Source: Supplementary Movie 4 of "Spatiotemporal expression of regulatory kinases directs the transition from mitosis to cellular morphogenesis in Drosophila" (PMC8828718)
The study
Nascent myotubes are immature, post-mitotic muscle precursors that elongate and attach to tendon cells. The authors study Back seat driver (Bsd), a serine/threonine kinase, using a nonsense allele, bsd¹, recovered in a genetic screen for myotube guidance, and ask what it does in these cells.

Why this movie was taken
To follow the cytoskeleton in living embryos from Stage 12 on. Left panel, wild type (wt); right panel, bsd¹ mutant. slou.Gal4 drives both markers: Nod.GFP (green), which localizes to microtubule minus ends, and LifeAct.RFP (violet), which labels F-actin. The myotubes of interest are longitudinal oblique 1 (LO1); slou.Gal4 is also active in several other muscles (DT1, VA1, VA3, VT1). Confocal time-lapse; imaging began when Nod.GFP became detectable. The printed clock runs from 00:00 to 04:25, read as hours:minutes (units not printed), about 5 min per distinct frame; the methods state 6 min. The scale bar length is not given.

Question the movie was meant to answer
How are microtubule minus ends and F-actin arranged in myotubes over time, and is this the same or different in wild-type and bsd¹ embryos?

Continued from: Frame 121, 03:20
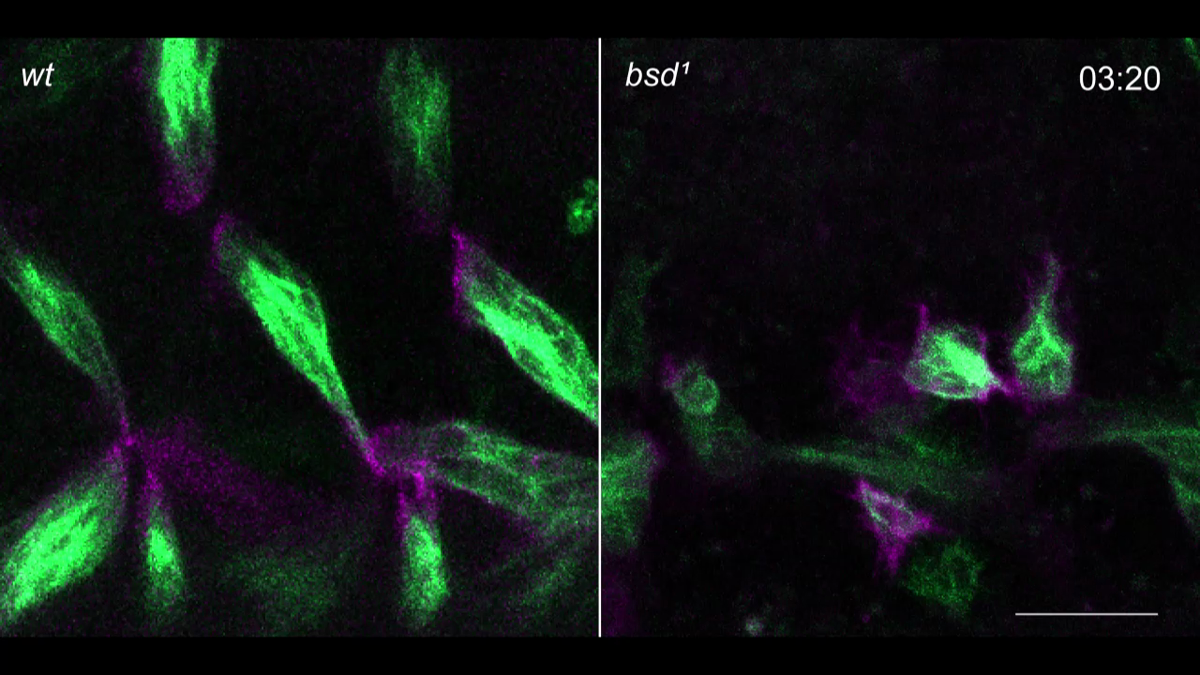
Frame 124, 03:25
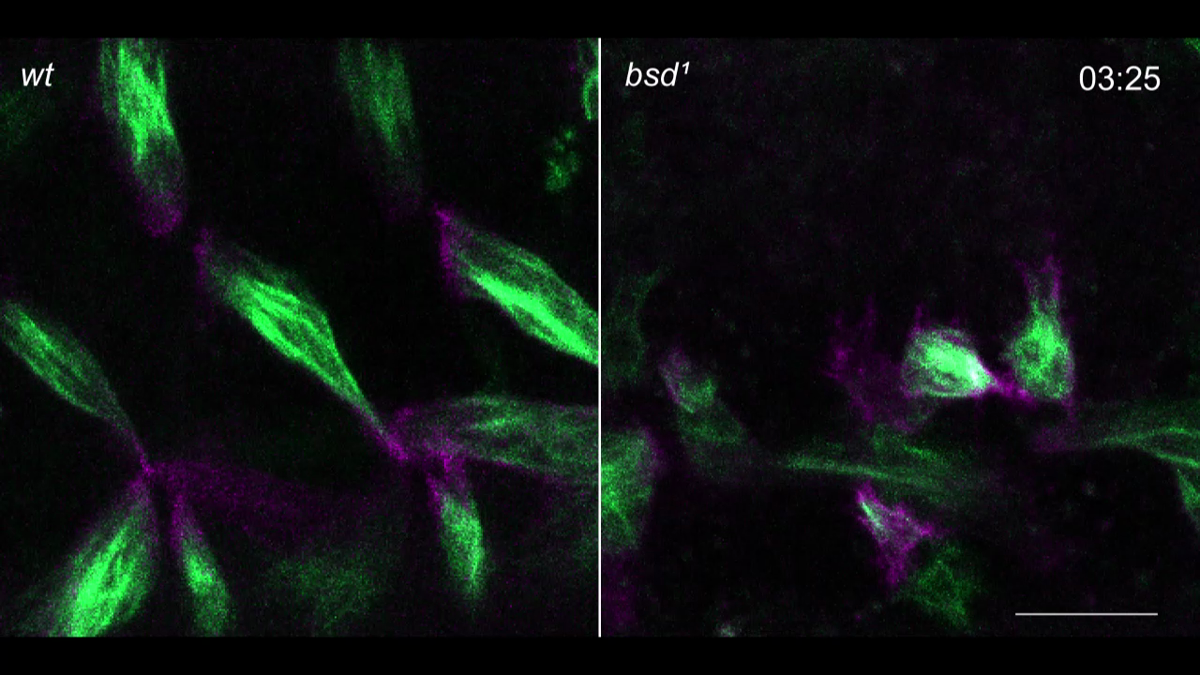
The wild-type muscles keep their arrangement while the whole field rotates slightly. Far tips and margin-side junctions swing in opposite directions around the middle cell, with little change in spacing, so this is probably the embryo turning rather than myotubes migrating. The ends meeting at each junction stay together, which fits stable contacts, though a rigid turn hardly tests their strength. Nod.GFP looks less massed and more like fine lengthwise strands in nearly every muscle. Such a simultaneous change within five minutes is probably mostly focus or gain, revealing order that was already there.

In bsd¹, actin keeps remodelling without a settled direction. The teardrop lobe's single process becomes broader and forked, with LifeAct along two prongs and Nod.GFP mostly at its base, so the local alignment seen at 03:20 was not followed by directed extension. A LifeAct bridge to its compact partner is clear again, while the Nod.GFP-poor neighbour raises more distinct spikes. In the cell nearer the margin, Nod.GFP brightens at a LifeAct-rich corner, again poorly separating minus ends from actin.

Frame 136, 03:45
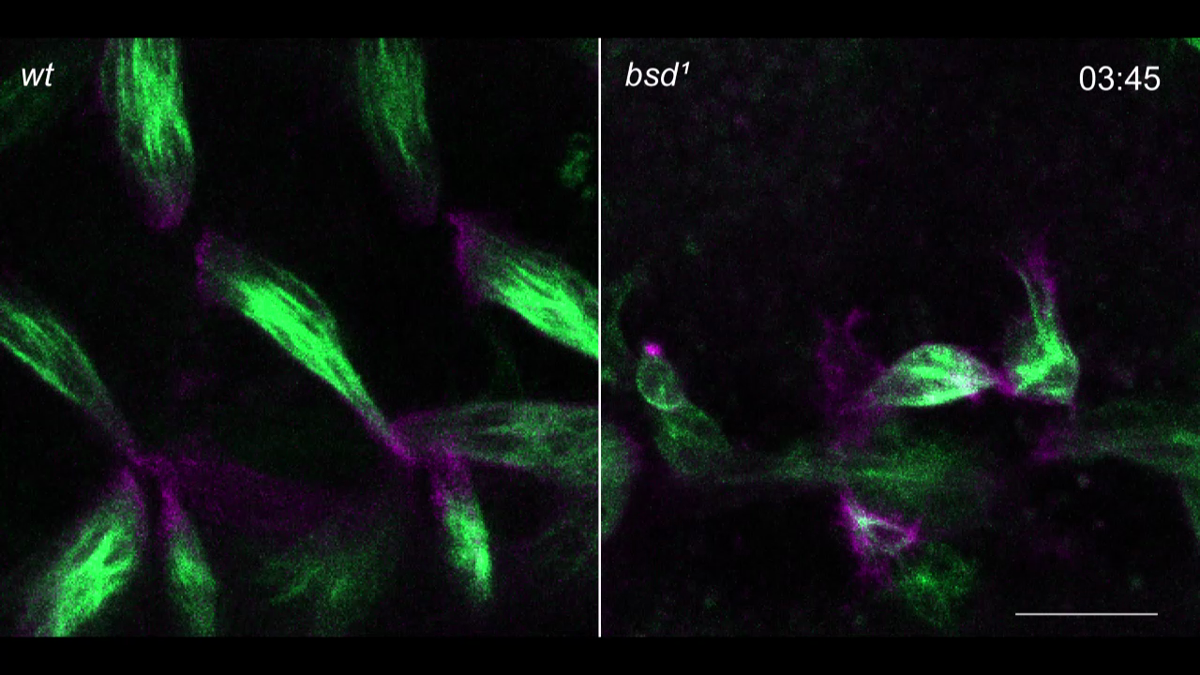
The wild-type muscles hold their attachments and polarity, with no clear further elongation. Junctions stay together and LifeAct caps still flank lengthwise Nod.GFP arrays. Nod.GFP looks denser in the middle cell's shaft and neck, but small changes in gain or focus could explain that.

The bsd¹ cells show a late, partial polarization. The compact lobe goes from round to lens-shaped, tapering at both ends and lengthening by about a quarter by 03:45, while its Nod.GFP changes from a dense mass into curved strands along its new long axis. One end stays tied to its partner by a LifeAct bridge; the other meets the spiky LifeAct patch I called a separate cell, which may instead be this lobe's own protrusion. The partner's fork narrows to one process from 03:30, and Nod.GFP strands enter it by 03:45, so alignment has returned there, although its body does not lengthen. Linear arrays can therefore form without Bsd, but in the lens-shaped lobe they come about two hours after the wild-type ones, as if microtubule reorganization were delayed rather than blocked. The two lobes' axes still diverge. In the cell nearer the margin, Nod.GFP outlines a triangle inside LifeAct-rich corners, still without a dominant end.

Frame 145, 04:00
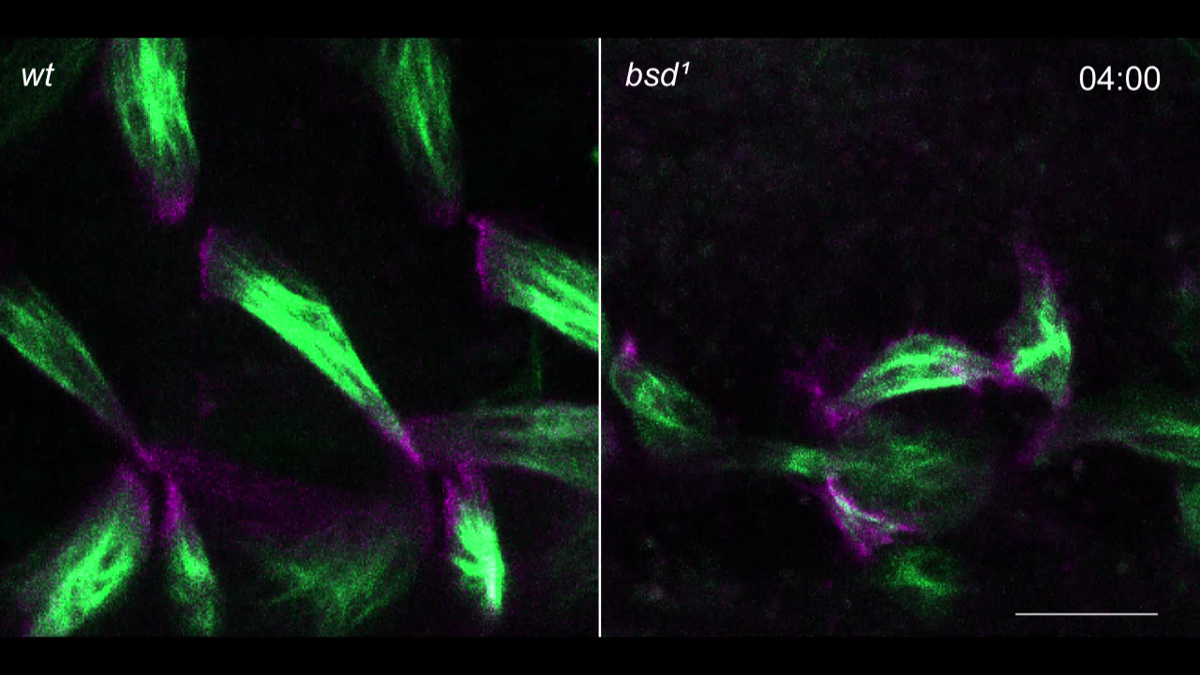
The wild-type muscles appear to be refining their attachments rather than growing. LifeAct at the far tips of the middle and third cells tightens from a ragged cap into a thin, straight border by 04:00, as expected if protrusive actin is giving way to a flat contact. On the margin side, LifeAct sharpens at the tip of the middle cell's neck, and a small dark gap opens beside the short muscle, so muscles meeting here probably keep separate ends. The short muscle's Nod.GFP brightens abruptly at 03:50, probably partly focus.

One bsd¹ lobe now elongates while the other does not. The lens-shaped lobe arches and lengthens by another quarter, to about 1.6 times its length at 03:20, with parallel Nod.GFP strands running along it and a compact LifeAct tip at its outer end. Aligned minus ends behind leading actin, in a cell that is lengthening, resemble the much earlier wild-type state. The faint, spiky LifeAct patch persists just beside that tip, so whether it is a second protrusion of this lobe or a separate cell stays open. Its partner tapers at both ends, but its Nod.GFP remains bent and its body does not lengthen. The cell nearer the margin narrows from a triangle to a wedge, with the two markers still overlapping.

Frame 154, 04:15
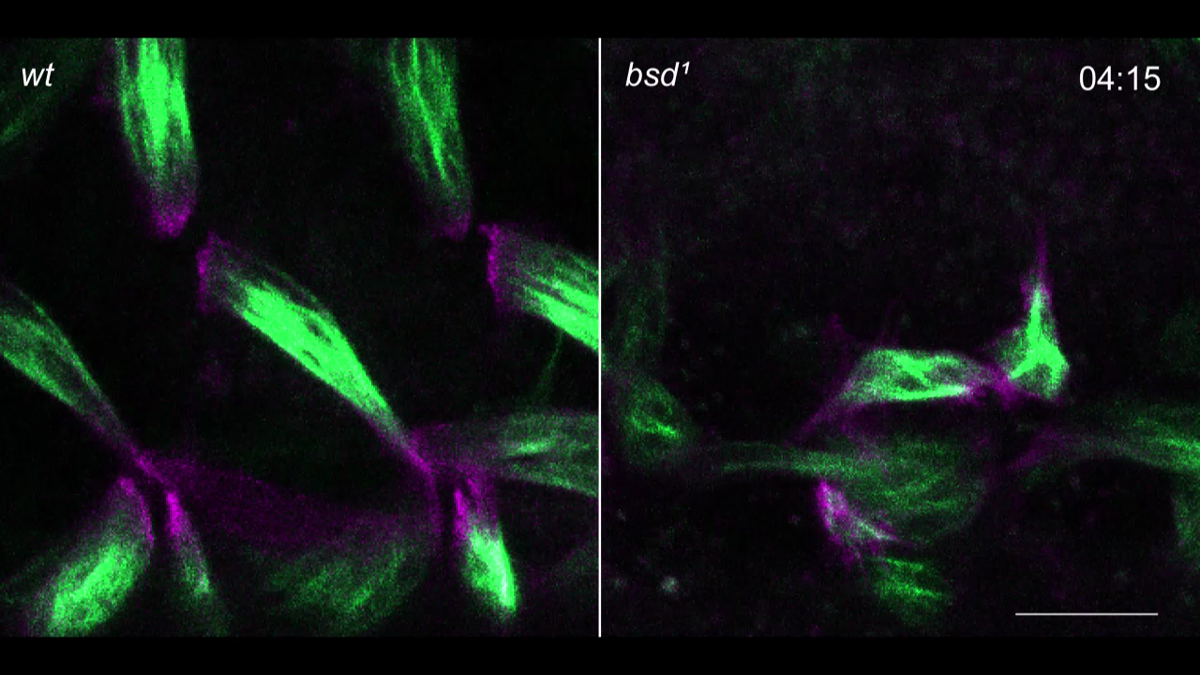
The wild-type muscles keep maintaining their attachments, with no further elongation. Their Nod.GFP arrays still run lengthwise around dark ovals, probably nuclei, between LifeAct-rich ends. At the margin-side junctions, LifeAct sharpens along the tips of the short muscles from 04:05, and the gap beside them persists, supporting separate but closely grouped attachments.

In bsd¹, the elongating lobe keeps what it has gained. It loses its arch by 04:05 but stays as long as at 04:00, and its Nod.GFP still runs mostly lengthwise, now parting around dark ovals much as the wild-type strands do. At its outer end the compact LifeAct tip is replaced by a thin process that reaches outward by 04:15, while the spiky patch beside it fades. That end is therefore still searching rather than attached. Its partner loses its second tapered end by 04:05, leaving a broad base and one spike; Nod.GFP straightens into the spike behind a thin LifeAct tip, but the body hardly lengthens. Alignment of the two markers thus accompanies elongation in one mutant lobe and not in the other. The cell nearer the margin keeps changing outline, with its markers still overlapping.

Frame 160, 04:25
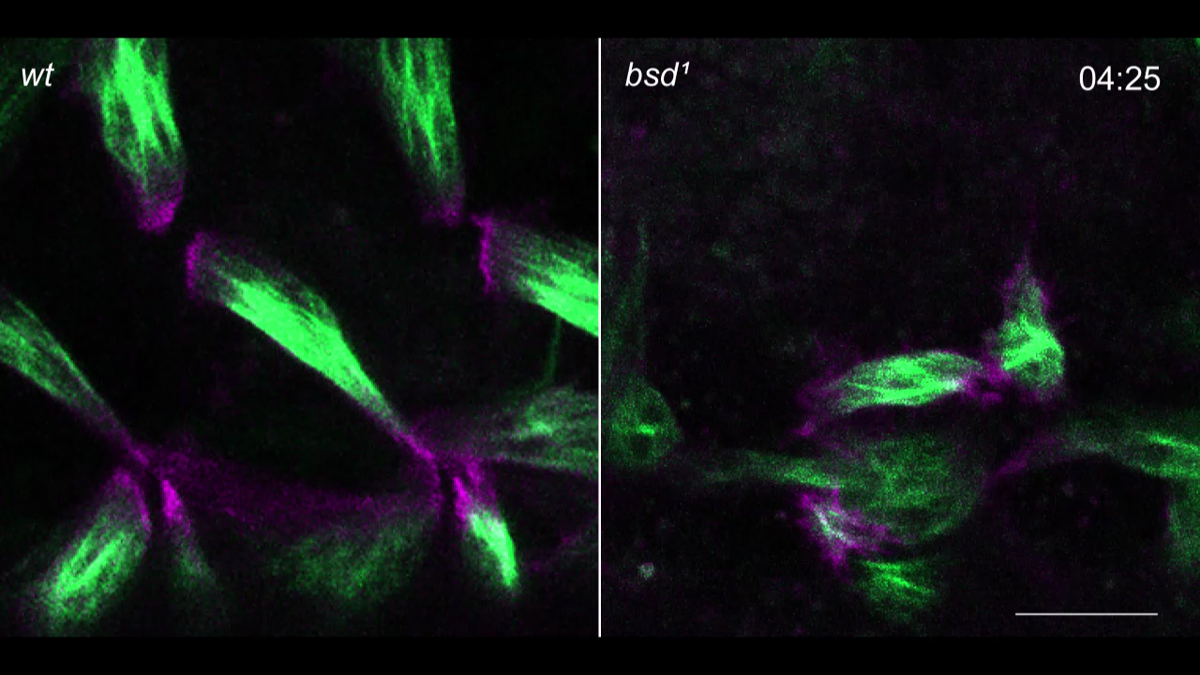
The wild-type muscles end the movie with stable attachments and separated cytoskeletal domains: Nod.GFP still runs lengthwise through the shafts, LifeAct still caps both ends of the middle cell, and the junctions drift slightly with the field without coming apart.

The two bsd¹ lobes end differently. The elongated lobe keeps its length and its mostly lengthwise Nod.GFP strands, but LifeAct at its outer end frays into a broad fringe rather than a flat cap. In its partner, Nod.GFP spreads from the spike into a triangle by 04:20, then gathers in a tangled mass at the base, while the LifeAct process shortens and short spikes surround it, so the alignment seen there at 04:15 was brief. LifeAct bristles around the cell nearer the margin, overlapping Nod.GFP.

Bsd thus seems not to be strictly required for protrusions or for linear minus-end arrays, but probably needed for those arrays to form on time and in every cell. In other work Bsd activates the kinase Polo and directs microtubule reorganization, presumably through Tumbleweed and Pavarotti (PMC11417883), which fits a delay. With one embryo per genotype, and mutant cell identity and stage uncertain, this remains tentative.

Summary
Wild-type LO1 myotubes separate their cytoskeleton along one axis: Nod.GFP marks microtubule minus ends in the shaft, while LifeAct marks F-actin at the tips. This polarity is present at 00:00. The middle cell lengthens about 1.5-fold between 00:05 and 02:20. By 01:15 Nod.GFP forms lengthwise strands, and from about 01:30 LifeAct clearly caps both ends of this cell. After about 02:20 the ends barely advance and the shafts thicken around dark ovals, probably nuclei. By 04:00–04:25 the far LifeAct caps are thin and straight and the grouped muscle ends stay together, as expected if protrusion is giving way to attachment.

The bsd¹ cells, presumed LO1, start compact with little Nod.GFP. They form two lobes with scattered LifeAct spikes by 01:15. Nod.GFP rings dark ovals from about 01:30 and the lobes round up by 03:00. From 03:20 one lobe gathers its Nod.GFP into lengthwise strands; it then grows about 1.7-fold by 04:25 and keeps both strands and length, though its actin edge is frayed. The other lobe sends out a process and aligns Nod.GFP in it only briefly, without its body lengthening, and ends with a tangle.

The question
The movie answers this partly: the arrangements differ, mainly in timing. In wild type, minus ends lie in lengthwise arrays between F-actin-rich ends from about 01:15–01:50 onward. In bsd¹, F-actin surrounds much of the cell in short protrusions and Nod.GFP lies along an edge or in rings (01:15, 03:00). Comparable linear arrays appear in one lobe only at about 03:25–03:50, roughly two hours later, and never last in the other. The mutant therefore looks delayed and incomplete rather than unable to build arrays. One embryo per genotype, uncertain mutant cell identity, stage and orientation, and changing gain and focus limit the conclusion; a younger mutant embryo could mimic part of the delay. Nod.GFP shows where minus ends accumulate, not how microtubules grow.

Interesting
1. In the mutant, elongation starts when the array aligns: the lobe that forms parallel strands lengthens from 03:25 to 04:00, while its partner, with bent or tangled Nod.GFP, does not. An ordered array may permit elongation, or elongation may align the array. Moderately sure of the coincidence, not of the cause. Test by tracking identified LO1 cells in many stage-matched embryos, and by restoring Bsd or disrupting microtubules at different times.

2. Nod.GFP rings dark ovals in bsd¹ for well over an hour, whereas wild-type strands run lengthwise past similar ovals. Minus ends may stay at the nuclear envelope without being built into a long-axis array. In other work Bsd acts through Polo, presumably on Tumbleweed and Pavarotti, which reorganize myotube microtubules (PMC11417883). Low to moderate confidence. Test with a nuclear marker, γ-tubulin, a plus-end marker such as EB1 and three-dimensional imaging.

3. The mutant pair has several dark ovals and is joined by a strand or bridge. Founder myotubes can fuse with each other without Bsd (PMC11417883), so the lobes may be two founders joined rather than one stretched cell. Low confidence. Test with nuclear and membrane markers.

4. Some long cells beside the mutant lobes carry lengthwise Nod.GFP (03:00–04:25). Different muscles may need Bsd to different degrees, or these may simply be older or at another depth. Low confidence. Test by scoring each slou-expressing muscle with identity markers in stage-matched bsd¹ embryos.

